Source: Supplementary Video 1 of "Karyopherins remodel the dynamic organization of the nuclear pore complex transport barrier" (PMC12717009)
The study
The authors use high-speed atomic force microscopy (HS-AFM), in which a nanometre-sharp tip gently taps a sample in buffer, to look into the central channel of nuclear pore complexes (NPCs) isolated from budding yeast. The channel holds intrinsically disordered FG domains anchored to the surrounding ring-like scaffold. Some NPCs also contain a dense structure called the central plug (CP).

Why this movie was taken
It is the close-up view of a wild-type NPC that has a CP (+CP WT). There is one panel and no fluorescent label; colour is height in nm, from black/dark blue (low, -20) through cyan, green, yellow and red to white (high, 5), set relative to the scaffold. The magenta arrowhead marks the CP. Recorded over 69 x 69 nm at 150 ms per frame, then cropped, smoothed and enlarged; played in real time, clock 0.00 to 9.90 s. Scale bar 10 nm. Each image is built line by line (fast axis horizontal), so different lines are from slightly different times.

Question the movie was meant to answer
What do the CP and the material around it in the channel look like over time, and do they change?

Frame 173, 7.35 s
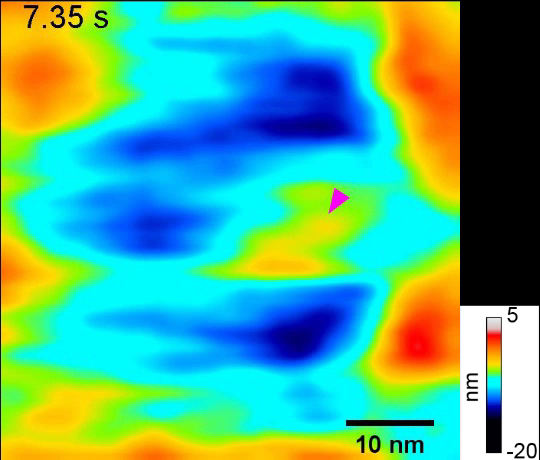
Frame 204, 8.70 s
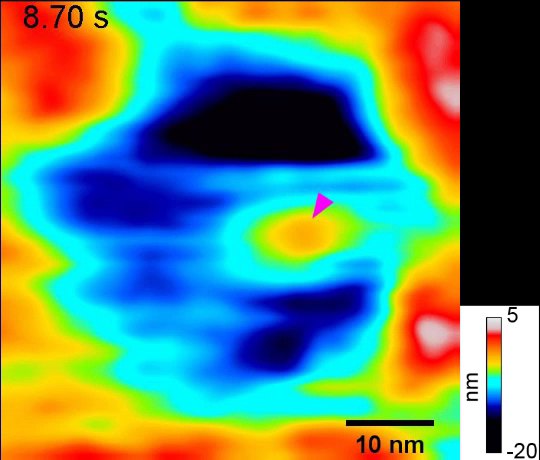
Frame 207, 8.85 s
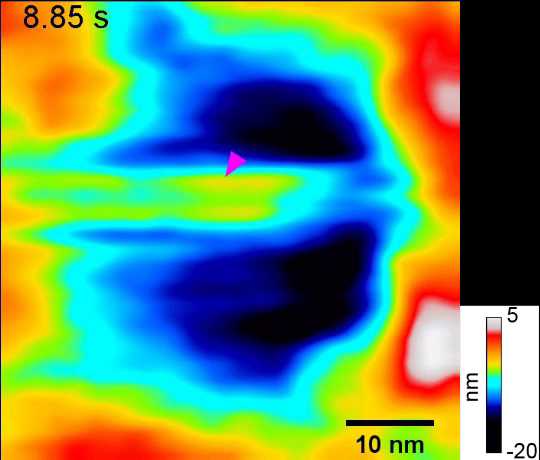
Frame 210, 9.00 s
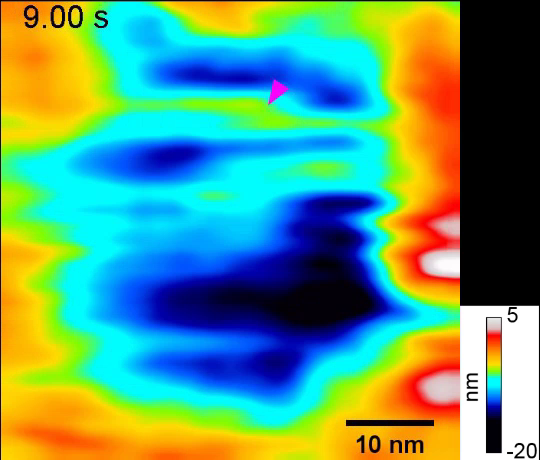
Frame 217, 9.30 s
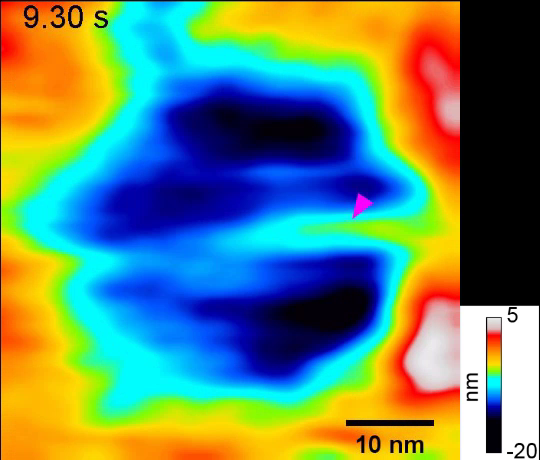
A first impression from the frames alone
The rim beside the plug's site rises about 1.5 s before the plug leaves it. Seen: the rim on the plug's lower flank becomes higher from 7.20 s (top of the height scale at its centre by 7.80 s). By 8.70 s both rim regions flanking the recess contain very high patches, while the plug still sits there. At 8.85 s the plug is displaced and the lower patch is larger; it stays high to the end. Inference: local scaffold flexing or tilt could loosen a tether, or plug or FG material could pile onto the rim. Accumulated tapping damage or a changed tip is also possible. A scaffold change that comes before plug release would be new for a channel usually treated as a fixed wall around moving FG chains. One pore gives order, not cause.

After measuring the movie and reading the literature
Rim rise precedes one plug shift, link unsupported
In one nuclear pore a patch of rim looks higher from about 7.2 s, before the central plug shifts at 8.85 s, but this order held for only 1 of 5 plug events I could test, the rise starts in the same image as a larger fall of the neighbouring rim, and part of it can come from the levelling of each image.

A nuclear pore's channel is ringed by scaffold, and in this pore a dense plug sits near a recess in the right-hand rim. The first reader saw the rim beside that recess rise before the plug shifted, and suggested that the scaffold might give way first.

The tests that could settle this cannot be run: unlevelled heights, trace against retrace, lower force, and more wild-type pores with a plug. The count available is against it. A rim rise came before 1 of 5 plug events: 1 of 2 here and 0 of 3 in two mutant pores.

Seen. The lower-right rim goes from 0.12±0.61 nm to 1.55±0.94 nm over 7.20-8.55 s and 4.0 nm afterwards, steadily above its past only from 7.80 s. Drift is about 1 nm or less. The upper-right rim does not share the lead. The largest rim event is elsewhere: the neighbouring bottom lobe falls from 3.1 to -4.4 nm at 7.20 s, as the lower-right rise begins. The plug later comes back several times while the rim stays high.

Levelling matters. Scan means and tilts are almost constant, and the Methods remove a plane and the mean scaffold height from every image. A fall in one place then lifts its surroundings. Simulated, the bottom and plug-site falls account for about half of the lower-right rise. Re-levelling on other rim patches leaves a step at about 7.2 s, but other patches gain as much, and the size runs from -1.46 to +3.63 nm with the patches chosen.

Results against this reading must be stated too. The bottom lobe fell in two earlier episodes with no lower-right rise of 1 nm, so coupling, by levelling or by material transfer, holds in 1 of 3 episodes. Levelling also gives the wrong sign at two corners. A relative rise against the upper-right rim survives, 1.25 nm, but lapses at 8.70 s. Some edges sharpen late and the lower-right rim correlates with pit depth, so damage, tip change and feedback are not excluded.

The paper plots scaffold fluctuation of 0.79-0.91 nm in a plugless pore, and otherwise uses the rim as a reference. Rim variability and scaffold flexibility are known.

My reading, at about 50%, is a local rim change of unknown nature, distorted by levelling and coincident with one plug shift. That the rim released the plug is about 4% likely. It concerns one pore only.

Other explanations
1. Scaffold change that loosens a tether and releases the plug (about 4%). For: order and nearness in one event. Against: 1 of 5 plug events; no rise before the 4.2-4.5 s shift (10-scan change 0.41-0.43 nm); the plug returns while LR stays high; UR does not lead.

2. Loose bottom-lobe, plug or FG material moving onto LR (about 16%). For: loss and gain coincide at 7.20 s, and LR is higher after the plug shift. Against: the same lobe's other two falls brought no comparable gain; no mass is seen crossing.

3. Tapping damage or altered tip (about 18%). For: late onset; deeper pits after 8.70 s; late sharpening of the left edge (0.183 to 0.242) and top edge (0.187 to 0.232). Against in the lead window: UR (0.199, 0.199) and LR (0.241, 0.244) edge slopes unchanged, though the bottom edge softened (0.261 to 0.226). Estimated force is 30-40 pN, which does not exclude damage.

4. Feedback overshoot leaving a pit, as data are taken left to right (about 7%). For: LR and pit depth correlate at -0.79 over the ten lead scans; row-wise r is -0.42. Against: the neighbouring pit is shallower in that window (-11.0 against -12.5 nm) and the row slope is only -0.26.

5. Ordinary rim fluctuation alone (about 5%). Paper: scaffold RMS 0.79-0.91 nm in a -CP pore line scan; too small for 4 nm by itself, but near the early rise.

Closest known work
Nearest opened in part: PMC6238600, AFM of individual frog nuclear pores. Same: rims and channels differ between pores, scaffolds are called dynamic, and rim height rises somewhat after importin-β. Differs: slow imaging, nuclear envelope, no plug-shift sequence. Left as new: only a nanometre-scale change of neighbouring rim patches within 150 ms in one isolated yeast pore, with its cause unknown.

PMC12717009 (source, opened): plug motion and short-time scaffold fluctuation, no rim-to-plug order.
PMC7752133 (opened in part): inner-ring reorientation with transport state in living cells; no rim height, no plug.
PMC12143695 (opened in part): meeting review; already suggests coupling of scaffold conformation to the central transporter, so the idea is not new.
PMC12804285 (opened in part): HS-AFM review; no match found.
PMC2725293 (abstract only, not opened): models predict global bending.

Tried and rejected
Drift: too small. Tip change: mixed edge slopes, no change at LR and UR in the lead window, changes elsewhere. Overshoot: weak slope, but a correlation in its favour. Levelling alone: explains about half, fails at two corners and at the earlier bottom falls. Bottom-to-LR coupling as a rule: 1 of 3 episodes. A streak detector missed the visible streaks at 6.15 and 8.10 s, so its result is not used. A check used wrong bar rows for the other movies and is discarded; in a check the bar ends were cut imperfectly for ΔFG, Nsp1FGx2 and -CP WT. Height saturates at 5 nm, and the broad cyan band, clock, scale bar and arrow limit accuracy. The 9.60 s excursion is not counted, because LR was already high.

